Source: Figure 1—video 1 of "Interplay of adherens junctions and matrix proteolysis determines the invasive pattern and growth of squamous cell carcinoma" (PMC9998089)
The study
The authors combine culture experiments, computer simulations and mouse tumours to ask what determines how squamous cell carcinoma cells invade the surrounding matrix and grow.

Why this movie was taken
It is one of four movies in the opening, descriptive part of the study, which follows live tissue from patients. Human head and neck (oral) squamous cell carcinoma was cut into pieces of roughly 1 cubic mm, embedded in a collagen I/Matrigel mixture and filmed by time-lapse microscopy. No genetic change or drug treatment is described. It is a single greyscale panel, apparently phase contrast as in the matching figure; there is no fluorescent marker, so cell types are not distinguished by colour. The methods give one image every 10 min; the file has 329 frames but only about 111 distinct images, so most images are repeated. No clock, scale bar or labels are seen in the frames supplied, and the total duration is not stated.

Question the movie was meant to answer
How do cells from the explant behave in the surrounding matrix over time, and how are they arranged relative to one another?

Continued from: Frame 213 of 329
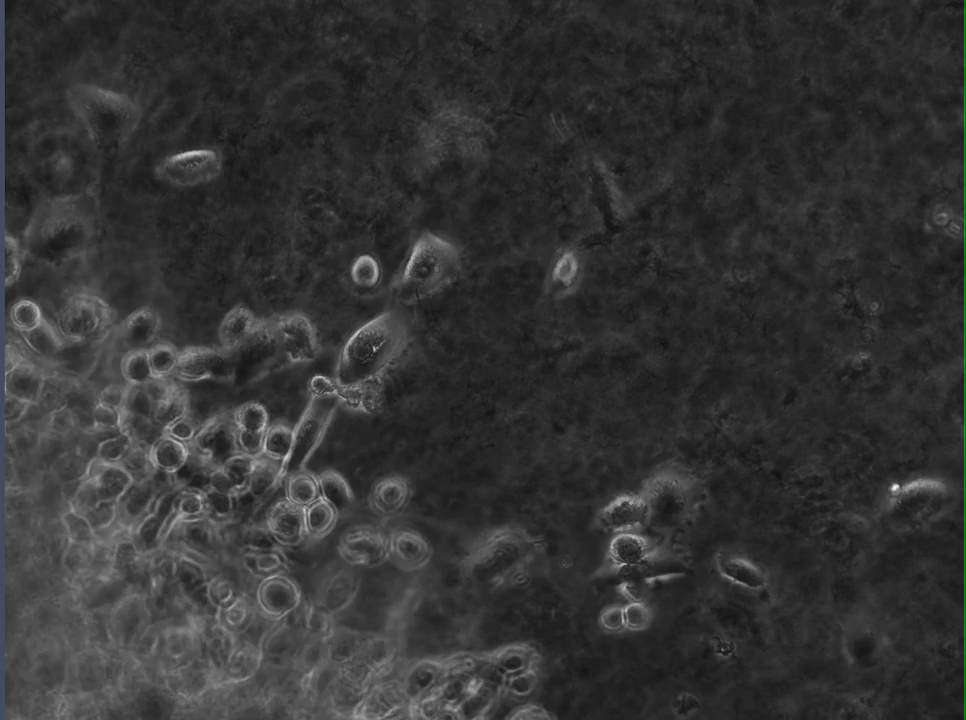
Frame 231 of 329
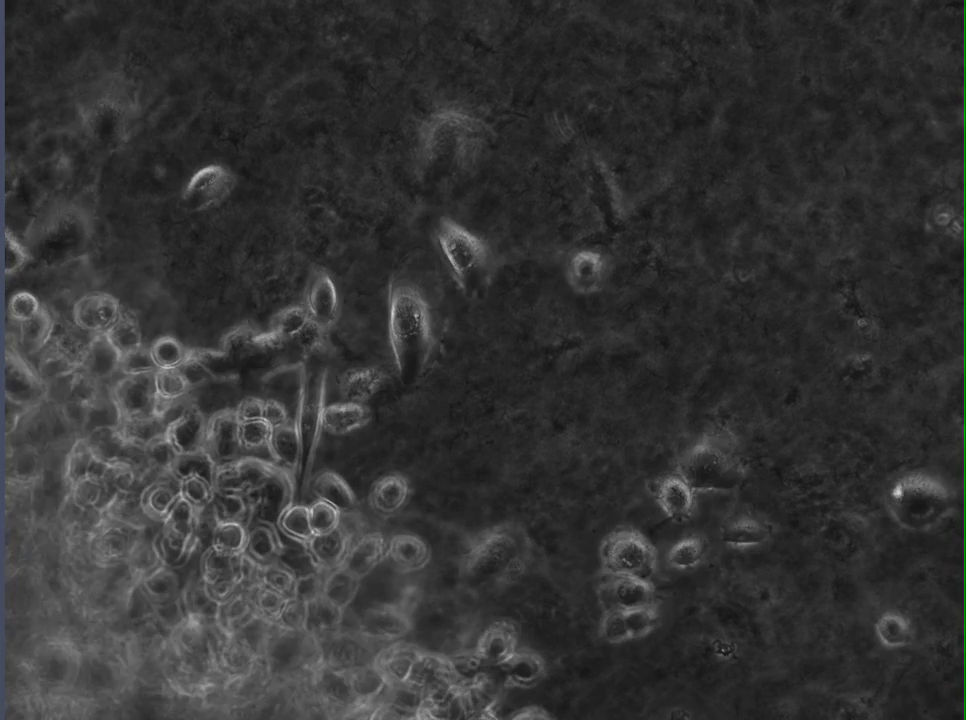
Carcinoma-like cells reinforce a cross-link between the bud and the upper file, while the explant margin adds cells by division. Along the margin beside the cross-link, two round cells each lengthen, pinch at the middle and become a pair of equal, touching cells within about 20 min, the clearest divisions so far although chromosomes cannot be seen.

The elongated cell keeps its tail at the bud but swings upright and lengthens until its front reaches beneath the file's end, away from the compact pair. Polarised traction with retained rear adhesion still fits, and its growing length suggests tension between two anchorages. The nearer former column cell reverses, moves inward and elongates against the file's outer end.

The irregular fragments gather into two rounded bodies with a flat border between them; then the border fades and one spread profile remains. This makes apoptosis less likely, and fits cleavage that failed and reversed, or daughters lying over one another. The front cell and the large triangular cell elongate and move farther into the gel, unfollowed.

In the bud, the granular cell drops away, leaving the end pair in contact. In the distant group, the thin cell retracts and rounds up and the upper two shift outward, while the possible daughters stay together beneath a cell that moves onto them.

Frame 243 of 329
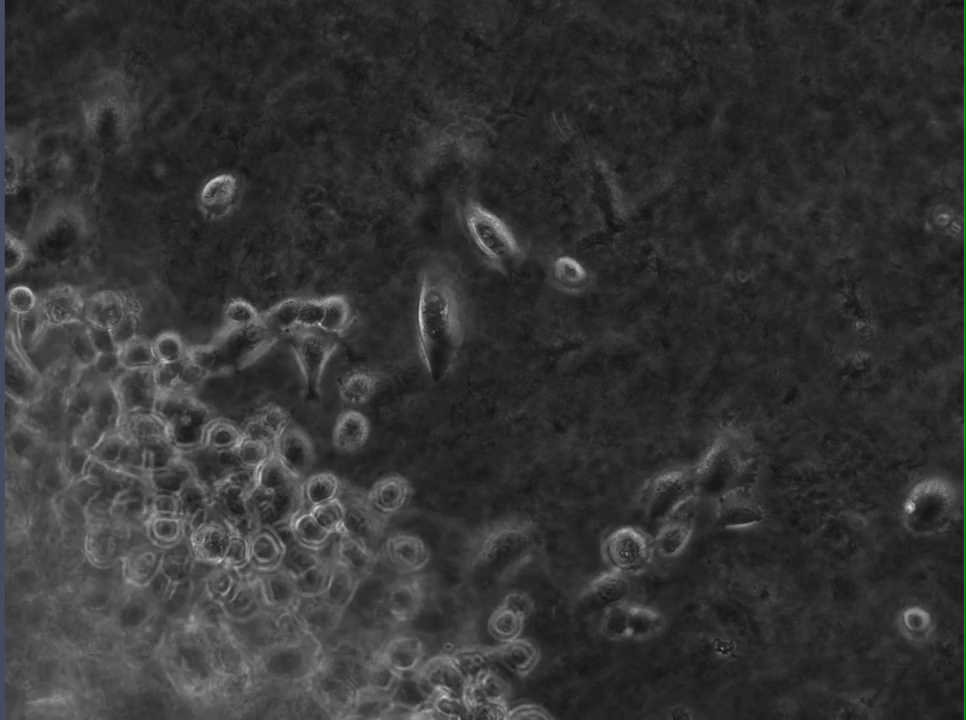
Carcinoma-like cells at the upper flank trade one link for another: the cross-link to the bud breaks, while the file it reached gains cohesion. The elongated cell's tail thins, releases from the bud, then shortens upward over several images, leaving a triangular cell with its broad front beneath the file's outer end. Rear adhesion failing before front adhesion, followed by actomyosin contraction, would explain this; the reinforcement I described was temporary. Above it, the former column cell that had turned back rounds up and settles against the file, making a row of three beadlike cells, still continuous through the stretched broad cell to the margin.

In the bud, a spread neighbour rounds up and joins the end pair in a short chain. The lower member of the compact pair, which had briefly looked cleaved, rounds up as a single cell.

The two large cells continue outward separately, while the other former column cell turns back toward them.

In the distant group, scattered upper cells extend and reconnect into an oblique file. The cell over the possible daughters slides off and thins; they remain together and flatten.

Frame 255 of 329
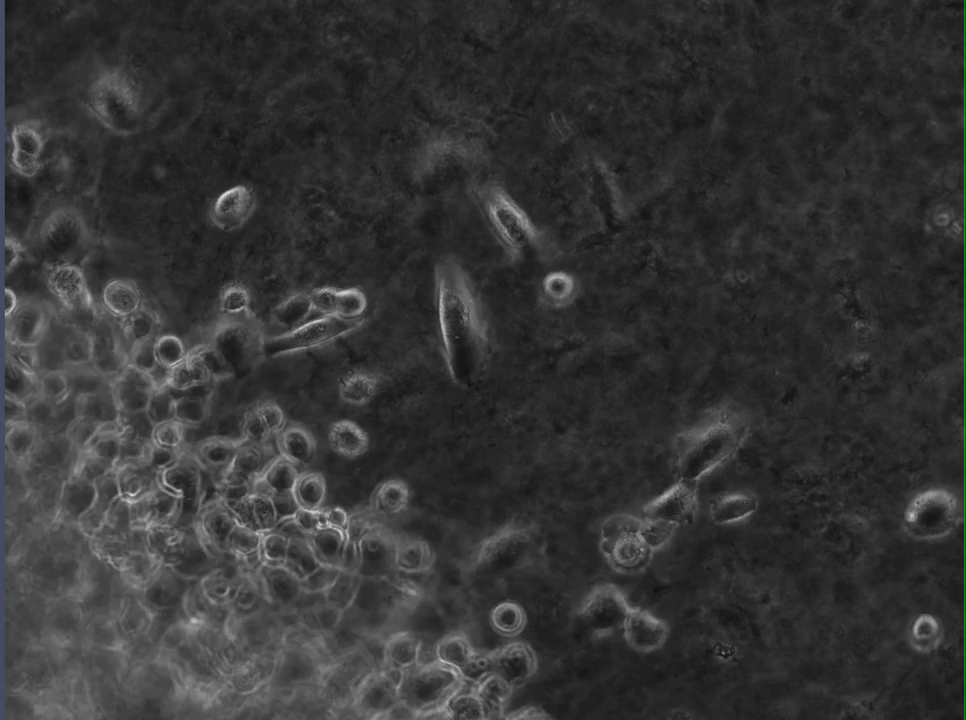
Carcinoma-like cells at the upper flank swap which cell carries the link to the explant. The beadlike row loses its inner contact with the broad cell, which shortens toward the margin, leaving a gap. The triangular cell beneath the row withdraws its tail and rounds up without dividing, then elongates along the row and sends a tapering process back to the broad cell, apparently closing the gap. Rapid repolarisation, with the row perhaps serving as an adhesive track, would explain this. The three beadlike cells stay together throughout.

In the bud, one cell rounds up brightly, then abruptly gives way to small blebby bodies; late cytokinesis and apoptosis both fit.

The returning former column cell briefly stretches to touch the outermost large cell, then rounds up and separates, so contact did not produce lasting adhesion.

In the distant file, the upper cells elongate and meet at a narrow junction. Below, the thin cell shortens against the possible daughters, leaving two visible bodies; compaction or overlap now obscures their identities.

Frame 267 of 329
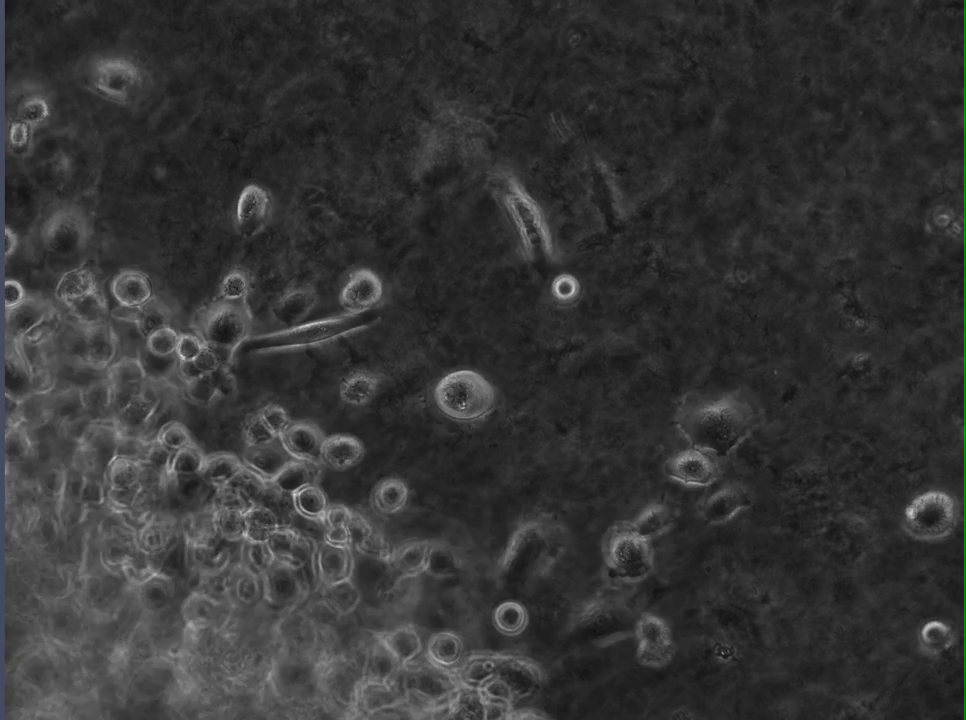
Carcinoma-like cells at the upper flank now hold their link to the gel through one stretched cell, as the row that seemed to guide it breaks up. The tapering cell lengthens and thins while staying in contact with the broad cell, as expected of a cell under tension between two adhesions. Its front reaches beneath the outer pair, which compacts into one round profile, by tight adhesion or overlap. Their flat inner neighbour is left behind, so the row was temporary too.

Farther out, the nearer large cell, the file's former front cell, draws in its long ends stepwise, moves along the explant's flank and becomes a big round cell; contraction or mitotic entry both fit. The outermost cell, triangular earlier, stretches toward the returning former column cell without clear contact.

In the bud, the blebby bodies give way to smooth, adjoining round profiles, favouring division over apoptosis. The compact pair's lower member closes the gap to the marginal cells, extending the explant by recruitment.

In the distant file, the middle cell rounds up toward its outer neighbour and leaves the inner cells. Below, one partner thins and spreads.

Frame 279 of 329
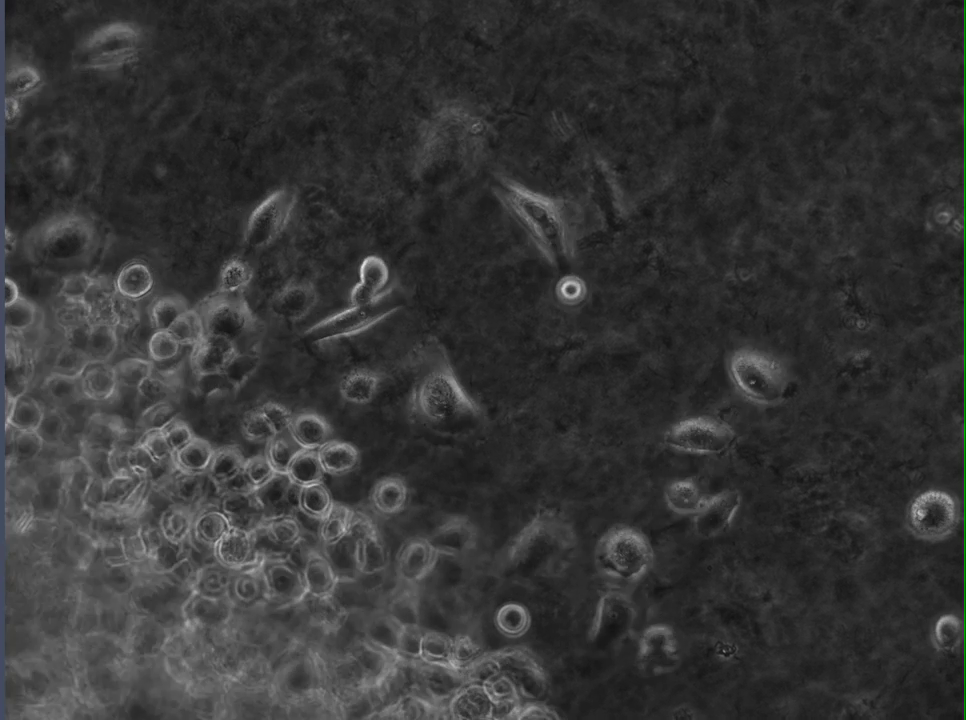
Carcinoma-like cells at the upper flank again lose their link to the explant, because the stretched cell gives way at its inner end. Its tapered tail releases from the broad cell and quickly draws outward, while its front stays beneath the outer pair. Failure of the more heavily loaded rear adhesion, then actomyosin recoil, would explain this. The outer pair's single round profile separates into two joined lobes, favouring overlap or tight packing over any loss of a cell.

The large round cell spreads into a triangular shape without dividing, so transient contraction now fits better than mitotic entry. The outermost cell broadens, its rear reaching close to the round former column cell.

Cells in and behind the bud draw into a more continuous, closely packed cluster that advances little; cortical tension and adhesion may contribute, as may focus.

In the distant file, the outer cell leaves and rounds up, the middle cell follows without touching it, and an inner cell moves outward to join a thin neighbour: again an exchange of partners.

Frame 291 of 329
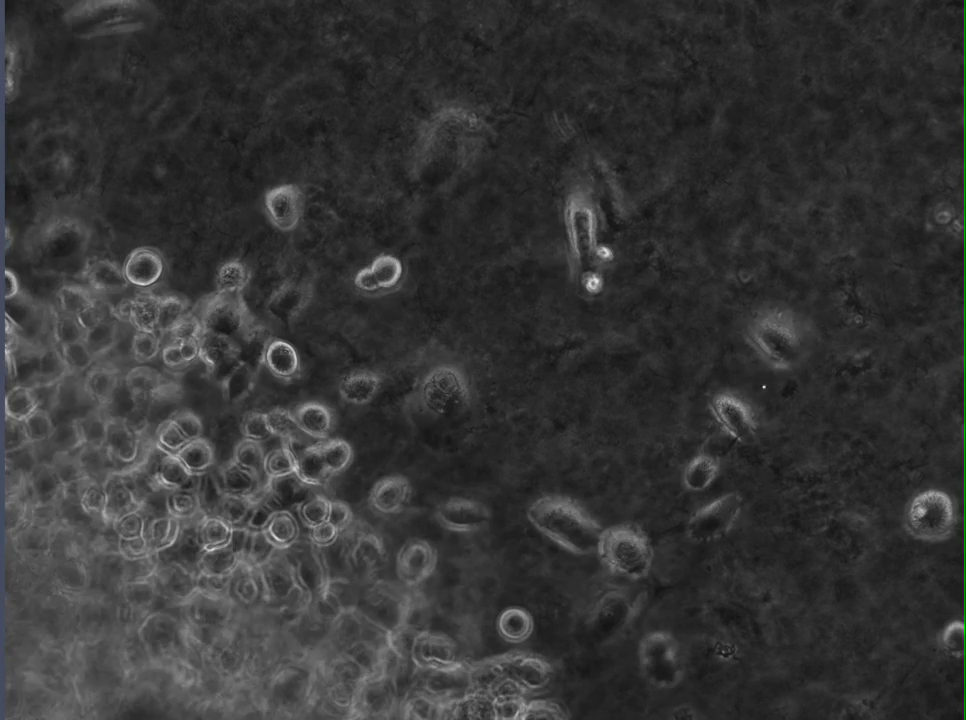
Carcinoma-like cells at the upper flank again change direction: the formerly stretched cell turns back toward the explant. It slides inward from beneath the outer pair, trailing a thin tether that lengthens, then vanishes abruptly as the cell rounds up near the margin. Reversed polarity with retained rear adhesion, then release and actomyosin contraction, would explain this. The outer pair stays behind, briefly compact before two lobes reappear, so it remains cohesive but isolated.

The round former column cell touches the outermost cell's rear, becomes blebby and is replaced by two small, separate, refractile bodies. Division remains possible, but their small size makes apoptosis a serious alternative. The outermost cell shortens, then elongates again beside them. The large triangular cell loses its bright outline and flattens into a thin, wide skirt around its granular centre, without visible daughters, as if adhesion had won over contraction.

The bud stays clustered without advancing. Below it, an elongated cell contacts a large round cell. In the distant file, the inner cell leaves its thin neighbour and follows the outward-moving middle cell, so that partnership was brief.

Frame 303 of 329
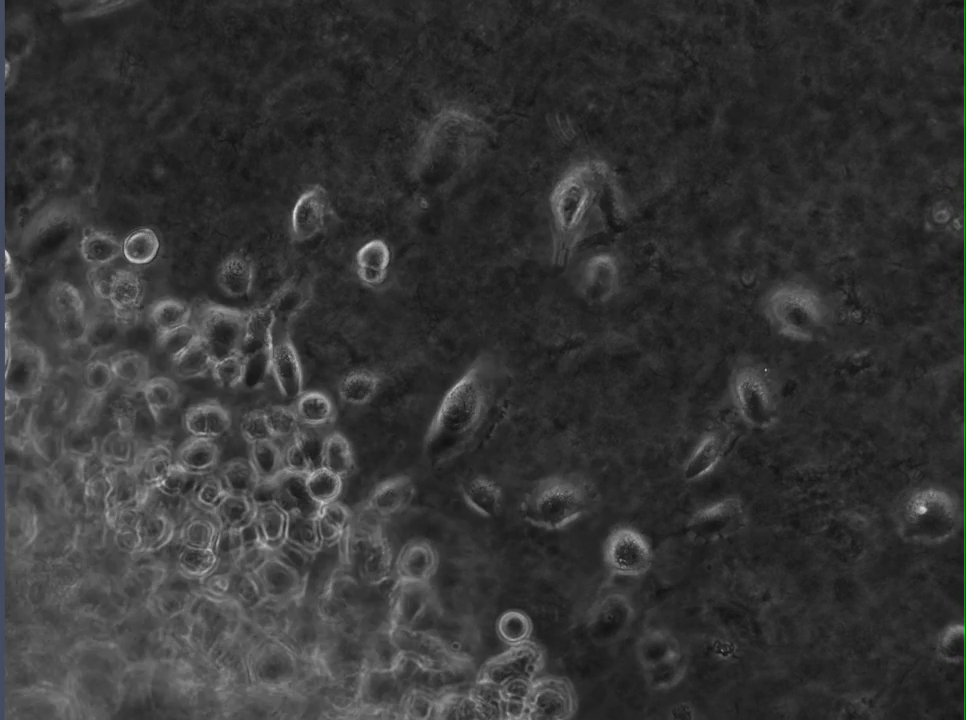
Carcinoma-like cells at the upper flank restore contact along the explant instead of extending into the gel. The cell that turned back and rounded up elongates against a thin neighbour beside the broad cell, its lower end pointing at the bud's uppermost cell and nearly closing that gap. Renewed adhesion and polarity would explain this. The outer pair swings round with its two lobes joined, so it stays cohesive though isolated.

Farther out, the two refractile bodies come together and give way to one larger, smoother cell. This makes apoptosis less likely than I suggested; a constricted or incompletely cleaved cell re-spreading fits better, though overlapping daughters remain possible. The outermost cell shortens and broadens above it, trailing thin processes.

The large flattened cell draws in its skirt and re-elongates into a spindle without dividing, so it alternates between contracted and spread states. Below, the elongated cell shortens and loses its round partner.

In the distant file, the inner cell lengthens behind the middle one as all three shift outward, now better aligned. The leading cell remains separate, so they do not form a continuous strand.

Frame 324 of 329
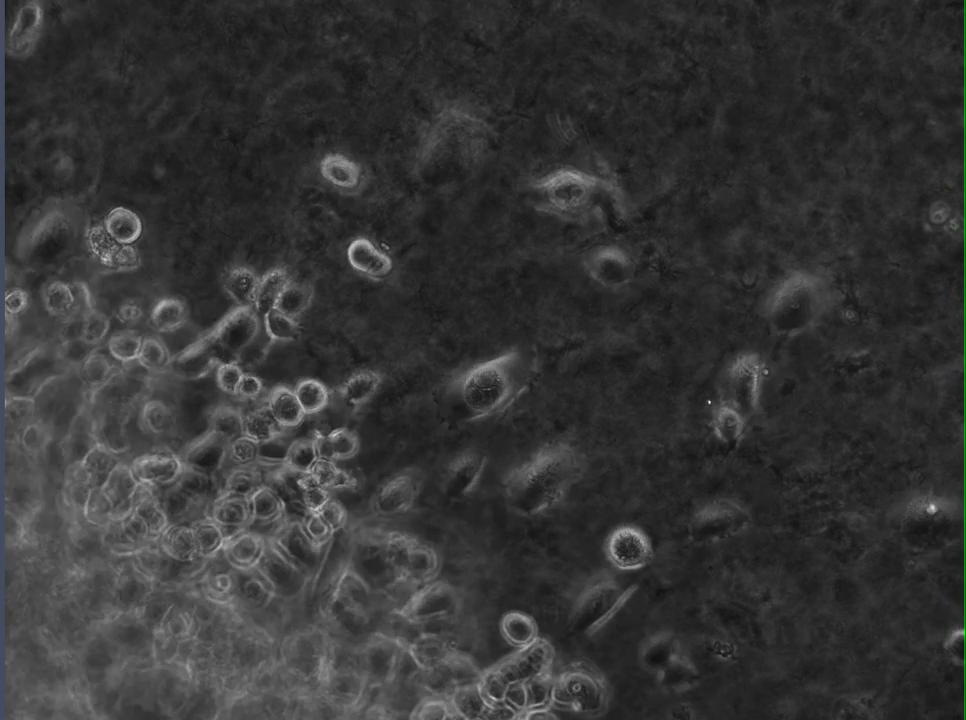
Carcinoma-like cells at the upper flank lose the link they had just restored along the explant. The turned-back cell first lengthens and thins until it spans from beside the broad cell to the bud's uppermost cell. Its upper end then tapers to a free point, and over two images it shortens into a teardrop and rounds up against the uppermost cell, forming a touching pair. Failure of the upper adhesion and actomyosin recoil into the bud explains this; the uppermost cell stays round throughout, so the pair is not its division.

The broad cell elongates with its tail toward the explant, while its neighbours gather into a compact fan at its outer end. In the bud, a smooth round cell gives way to irregular blebby bodies; apoptosis and division remain open.

The isolated outer pair rotates but stays joined. The large spindle shortens and broadens again without dividing. In the distant file, the inner cell reaches the middle one, shortening against it, while the leader remains separate.

Near the movie's end, selective cohesion has thus produced clusters and brief files here, but no lasting invasive strand.

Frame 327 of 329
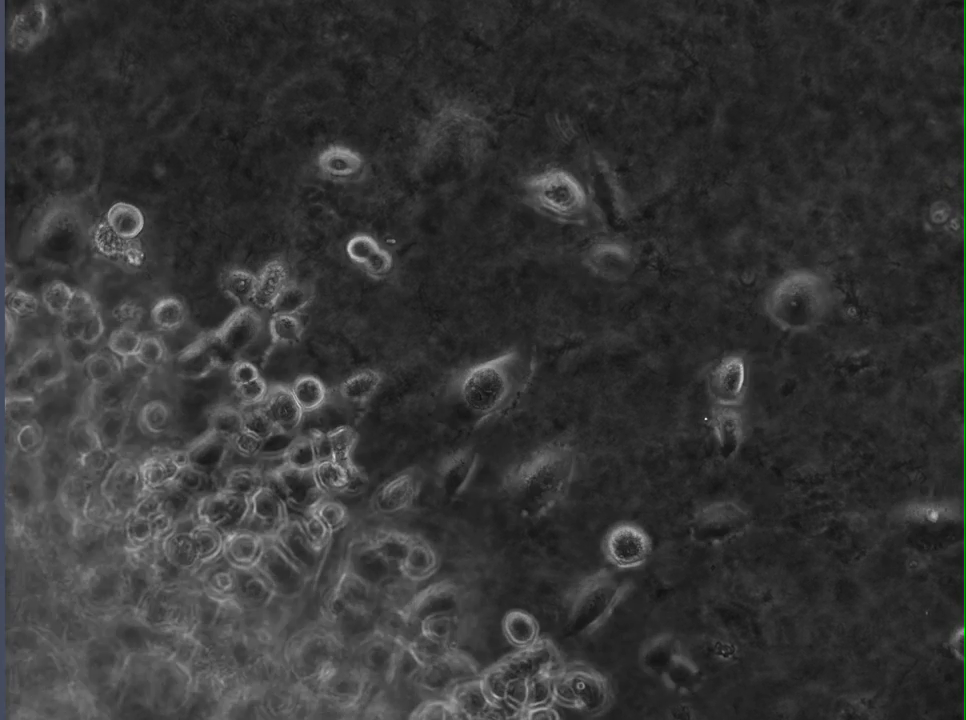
Carcinoma-like cells in the bud appear to recover from their blebbing phase while staying packed together. Within about one imaging interval, the irregular blebby bodies give way to smoother, adjoining profiles, some upright and spread. Cortical blebs retracting as adhesions re-form would explain this, favouring division or transient contraction over the apoptosis I left open; no chromosomes are visible to decide between them.

Beside the bud, the small round pair turns from side by side to stacked without separating, so its junction outlasts the movement. The isolated outer pair also stays joined, although its waist narrows to a clear dumbbell; as these were two separate cells in the earlier beadlike row, rotation about their junction fits better than late division.

At the upper flank, the fan loosens: its lowest cell rounds up and a gap opens between it and the broad cell, which stays elongated. In the distant file, the middle cell compacts and the inner one thins, narrowing their new contact, while the leader rounds up, still separate. Contacts therefore keep turning over without the margin advancing.

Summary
Tumour cells here move by cycles of elongation, traction, detachment and rounding, while junctions form and fail between neighbours. Times assume 10 min per distinct image, so about 18 h in all. The explant begins as a crowded margin with roughly eight cells already in the gel. A round cell beside it splits and re-forms as one by frame 39 (about 2 h), and another probably divides by frame 63. A file at the lower flank, partly gathered from outside cells, breaks by frame 120 (about 6.5 h), leaving a detached column. Cells then pack into a bud, and an elongated cell links explant to gel at frame 213 (about 12 h). By frame 231, two margin cells have clearly divided in two. Another stretched link, at frame 267 (about 15 h), recoils by frame 279. At frame 327 (about 18 h) more than twenty cells lie free in the gel. Comparing first and last frames revises my repeated "no advance": the in-focus area joined to the explant has grown by roughly 60%, and a compact lobe at the lower flank has moved out by about four cell diameters. Actomyosin tension pulling on unequal adhesions is the probable mechanism.

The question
Cells near this explant enter the gel mainly as individuals, with pairs and short files that form and break within hours, while the margin spreads as a crowded, loosely cohesive mass. Frame 120 shows a detached column and single cells, frames 213 and 267 show temporary links, and frame 327 shows clusters beside many separate cells. In the study's companion films, cells instead share a smooth, continuous border as a single-file strand, a thick strand or a broad front; no such structure forms here. This movie therefore looks like the weakly cohesive end of that range. No fibroblast-like leader brings carcinoma cells behind it. The answer is limited because cell types are unmarked, one focal plane can hide or mimic contacts, and the distant cells were already in the gel at frame 1, so their origin is unknown.

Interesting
1. Stretched cells usually release their inner end and recoil outward (by frames 120, 213, 243 and 279), but later releases of the outer end draw one cell back to the explant (291, 324). Junctions to the explant may often be the weaker anchor. Confidence is moderate, because few cells were followed. Cadherin imaging with laser cutting or myosin inhibition would test this.

2. Files form partly by recruitment, as gel cells move back and join (frames 81, 174, 267). Invasive-looking strands may therefore not always be outgrowths. Confidence is fairly high for the movement and low for cell identity. Mosaic labelling of the explant, with keratin and fibroblast markers and 3D tracking, would test this.

3. Rounding and apparent splitting do not always give two cells. Large cells round and re-spread without daughters (frames 120, 267, 279); in HeLa cells, partial loss of adhesion alone triggers ROCK-dependent rounding outside mitosis (PMC10165398). Three gel cells also seem to split into two bodies and return as one (frames 39, 231, 303), while margin cells beside the cross-link divide cleanly. Failed cytokinesis is possible, as happens in some fibroblasts on soft substrates (PMC4571092), but so are blebbing and overlap. Confidence is low to moderate. A nuclear and cell-cycle reporter would separate these and show whether binucleate cells form.

